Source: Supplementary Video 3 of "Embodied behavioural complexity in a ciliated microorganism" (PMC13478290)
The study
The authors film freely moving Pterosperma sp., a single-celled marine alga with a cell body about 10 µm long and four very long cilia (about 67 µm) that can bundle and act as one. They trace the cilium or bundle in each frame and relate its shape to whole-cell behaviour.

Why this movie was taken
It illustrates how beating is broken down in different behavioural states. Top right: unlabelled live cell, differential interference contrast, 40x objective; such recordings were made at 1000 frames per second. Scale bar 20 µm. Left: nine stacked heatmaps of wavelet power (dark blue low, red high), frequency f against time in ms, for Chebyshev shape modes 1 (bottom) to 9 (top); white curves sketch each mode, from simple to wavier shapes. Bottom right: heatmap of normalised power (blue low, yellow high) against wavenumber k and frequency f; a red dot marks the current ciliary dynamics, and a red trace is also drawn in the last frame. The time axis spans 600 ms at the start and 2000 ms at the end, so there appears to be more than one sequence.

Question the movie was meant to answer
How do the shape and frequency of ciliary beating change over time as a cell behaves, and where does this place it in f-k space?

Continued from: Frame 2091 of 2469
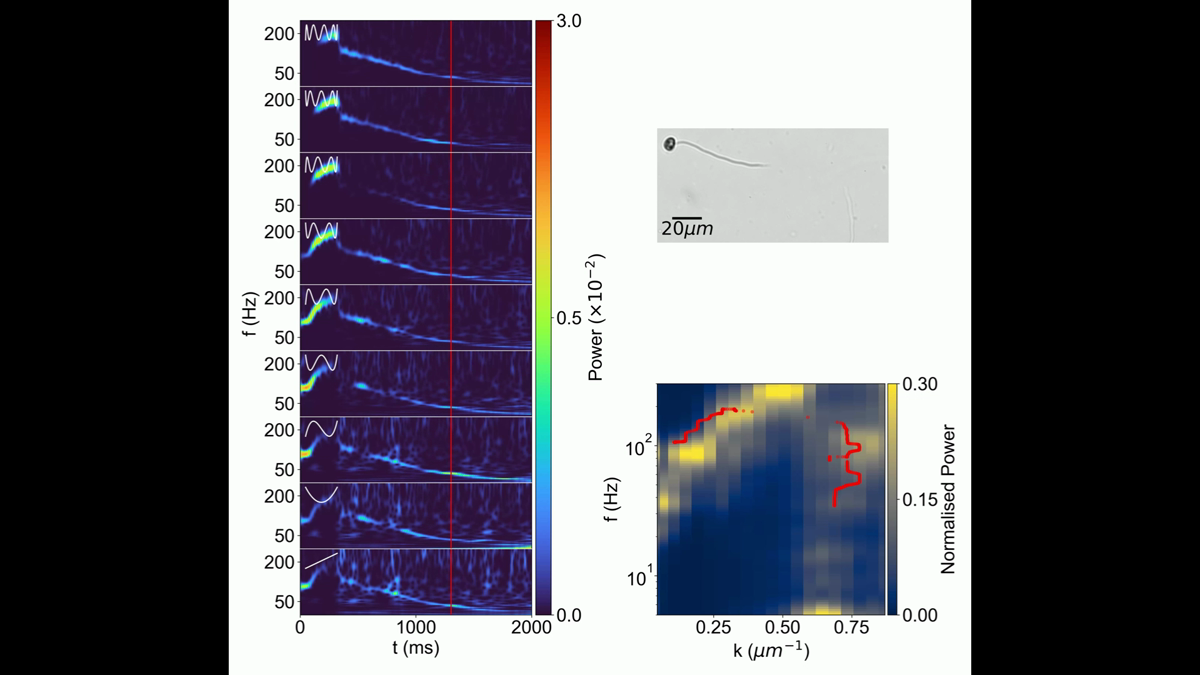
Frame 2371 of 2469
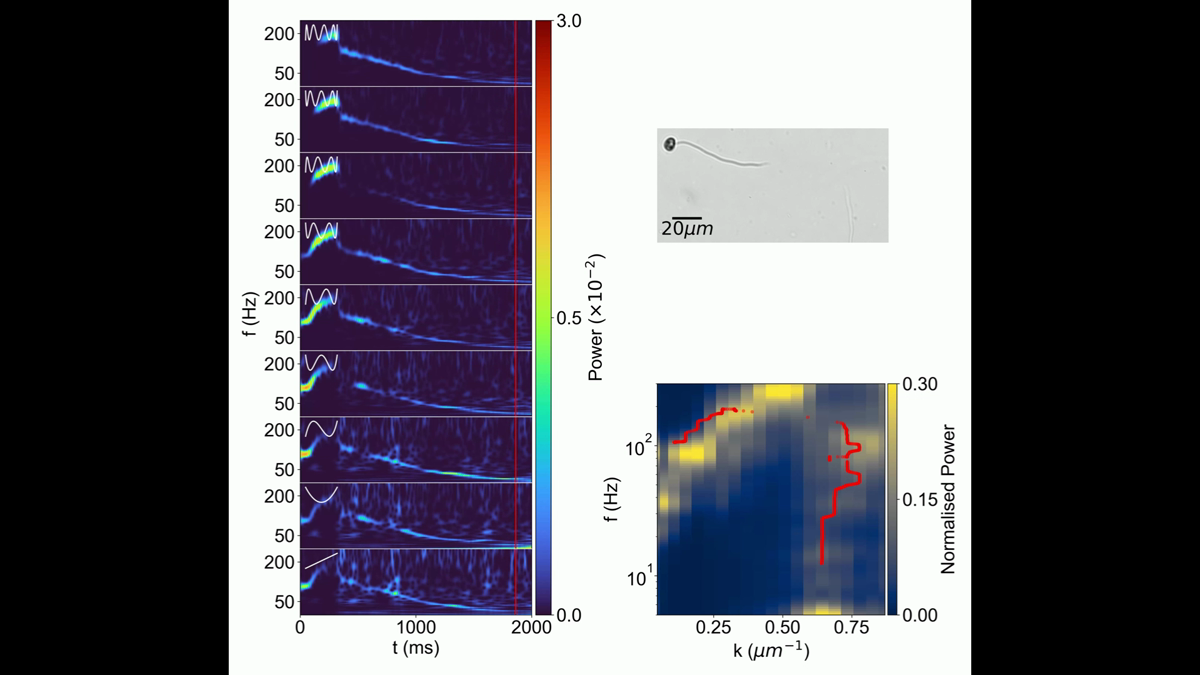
The cell keeps idling with its cilia extended and bundled, about 1.5 s after it stopped moving. From about 1300 to 1860 ms the body stays put within about 0.2 µm and the bundle holds its gentle double curve, so the earlier reset was lasting rather than a slow swing. Built-in curvature or a steady dynein bias could hold this shape.

Over that curve the ripple still runs from base to tip, now slow enough to follow crest by crest. Its frequency falls from about 35 to 12 Hz and its wavelength lengthens modestly, to about 13 µm, so each crest moves at about 0.16 mm/s, more than twenty times slower than the swimming wave. Its amplitude does not fall; it is about 0.2 µm, slightly larger than when the ripple was fast.

This is probably a dynein-driven oscillator running ever slower while keeping its stroke, as if the rate of switching sides, rather than the size of each switch, were being turned down. Waves so shallow and slow should push less than about 1 µm/s, in keeping with the still body.

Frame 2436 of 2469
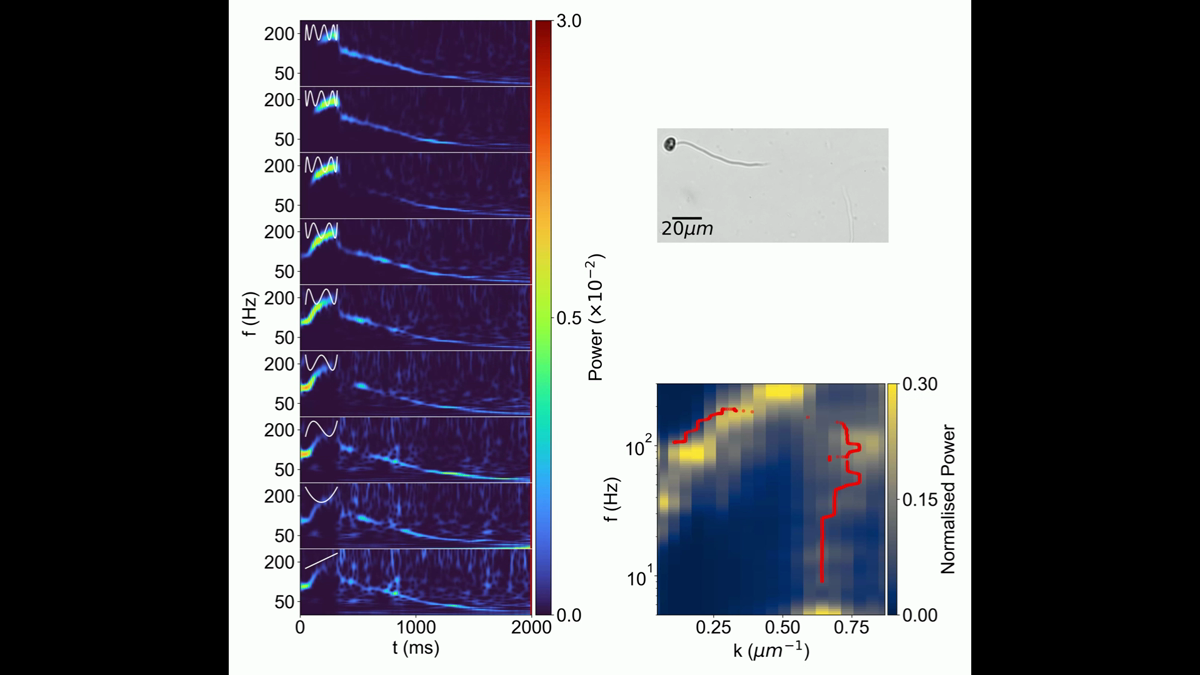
Pterosperma ends the recording parked but still rippling. From about 1860 to 2000 ms neither the body nor the gentle double curve of its bundled cilia changes, so the halt has lasted about 1.65 s without a restart. Holding the cilia extended, together and faintly active may let the cell resume swimming without reassembling the bundle or starting its beat from nothing, but this was not seen.

The ripple still travels from base to tip, at about 0.2 µm amplitude and 13 µm wavelength, while its frequency falls from about 12 to 9 Hz. In hertz the fall is flattening, yet the fractional loss remains about 2 per second, close to that of the preceding half second. Activation is probably fading gradually, with no sign of the wave dying away in size.

Overall, swimming followed a branch where frequency and wavenumber rose together as the stroke became finer and slower. Stopping left that branch abruptly for another kind of wave, tiny and short, whose frequency changed about fourteenfold with little change in wavelength or amplitude. The stop was therefore a distinct active state rather than swimming slowed to zero frequency.

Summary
Pterosperma swims body-first by sending bends from base to tip along its bundled cilia, probably powered by regulated dynein sliding. The forward swimmer held about 85 Hz and a 45 µm wavelength, moving near 400 µm/s until about 270 ms. It then lost its large bends, its cilia parted briefly near the base (about 304–364 ms), and by 365–410 ms it rebuilt a shallow ripple. This reached about 190 Hz and 20 µm by 600 ms, yet drove only about 115 µm/s.

In the roughly 120 ms turning sequence, a basal hook formed at 34–44 ms and was held, nearly stalling the cell, until about 69 ms. It then travelled outward and unrolled, and the body shot off on a heading about 125–130° away.

In the third sequence the cell also shifted to a finer, slower-swimming gait, starting by about 60–120 ms, and halted near 330 ms. Its cilia stayed extended and bundled until 2000 ms, but not silent: a ripple of about 0.2 µm amplitude and 11–13 µm wavelength kept running from base to tip. Behaviour therefore changed through the form of the stroke, with only brief, local parting of the bundle.

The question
Largely answered for these recordings. In swimming, frequency and wavenumber rise together while power moves from middle to higher shape modes (frames 211–811, and again 1056–1181). In the turn, one large bend lowers the trace to about 15 Hz and k near 0.05 µm⁻¹ before fast beating returns near 135–140 Hz (frames 876–991). At the stop, strong power collapses. The trace jumps through a few scattered points from k near 0.3 to above 0.7 µm⁻¹, then falls to about 9 Hz at 0.64 (frames 1486–2436). The fine ripple visible on the stopped bundle matches this branch in frequency throughout, though its measured wavelength is somewhat longer than the trace implies. With few recordings, generality and molecular causes remain open.

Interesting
1. A faster beat accompanied slower swimming in two sequences, while implied wave speed stayed near 3–5 mm/s. The cell may trade bend amplitude for frequency, perhaps for fine control or feeding. I am confident of the pattern, not its purpose. Measure bend amplitude and flow, and manipulate calcium.

2. After the halt, the ripple slowed from about 125 to 9 Hz while its amplitude and wavelength hardly changed, and it ran on through the posture shift at 820–1020 ms. Its base-to-tip travel makes outside vibration unlikely and dynein activity probable. It may keep the axonemes ready to restart, as suggested by the minute oscillations of stopped Pyramimonas octopus flagella [PMC7616082]. Test with dynein inhibitors and calcium changes, and ask whether restarts are faster while the ripple is fast.

3. The hook formed as the cell came within a micrometre or two of a neighbour's filament. Contact might trigger turning through mechanosensitive channels, but with one event my confidence is low. Touch cells with a micropipette, with and without channel blockers or external calcium, and compare turning rates with those of isolated cells.

4. The cilia parted near the base only while the beat was being reset. They may have to fall out of step before adopting a new rhythm; with one recording this is a guess. Film the base at higher magnification through many gait changes.

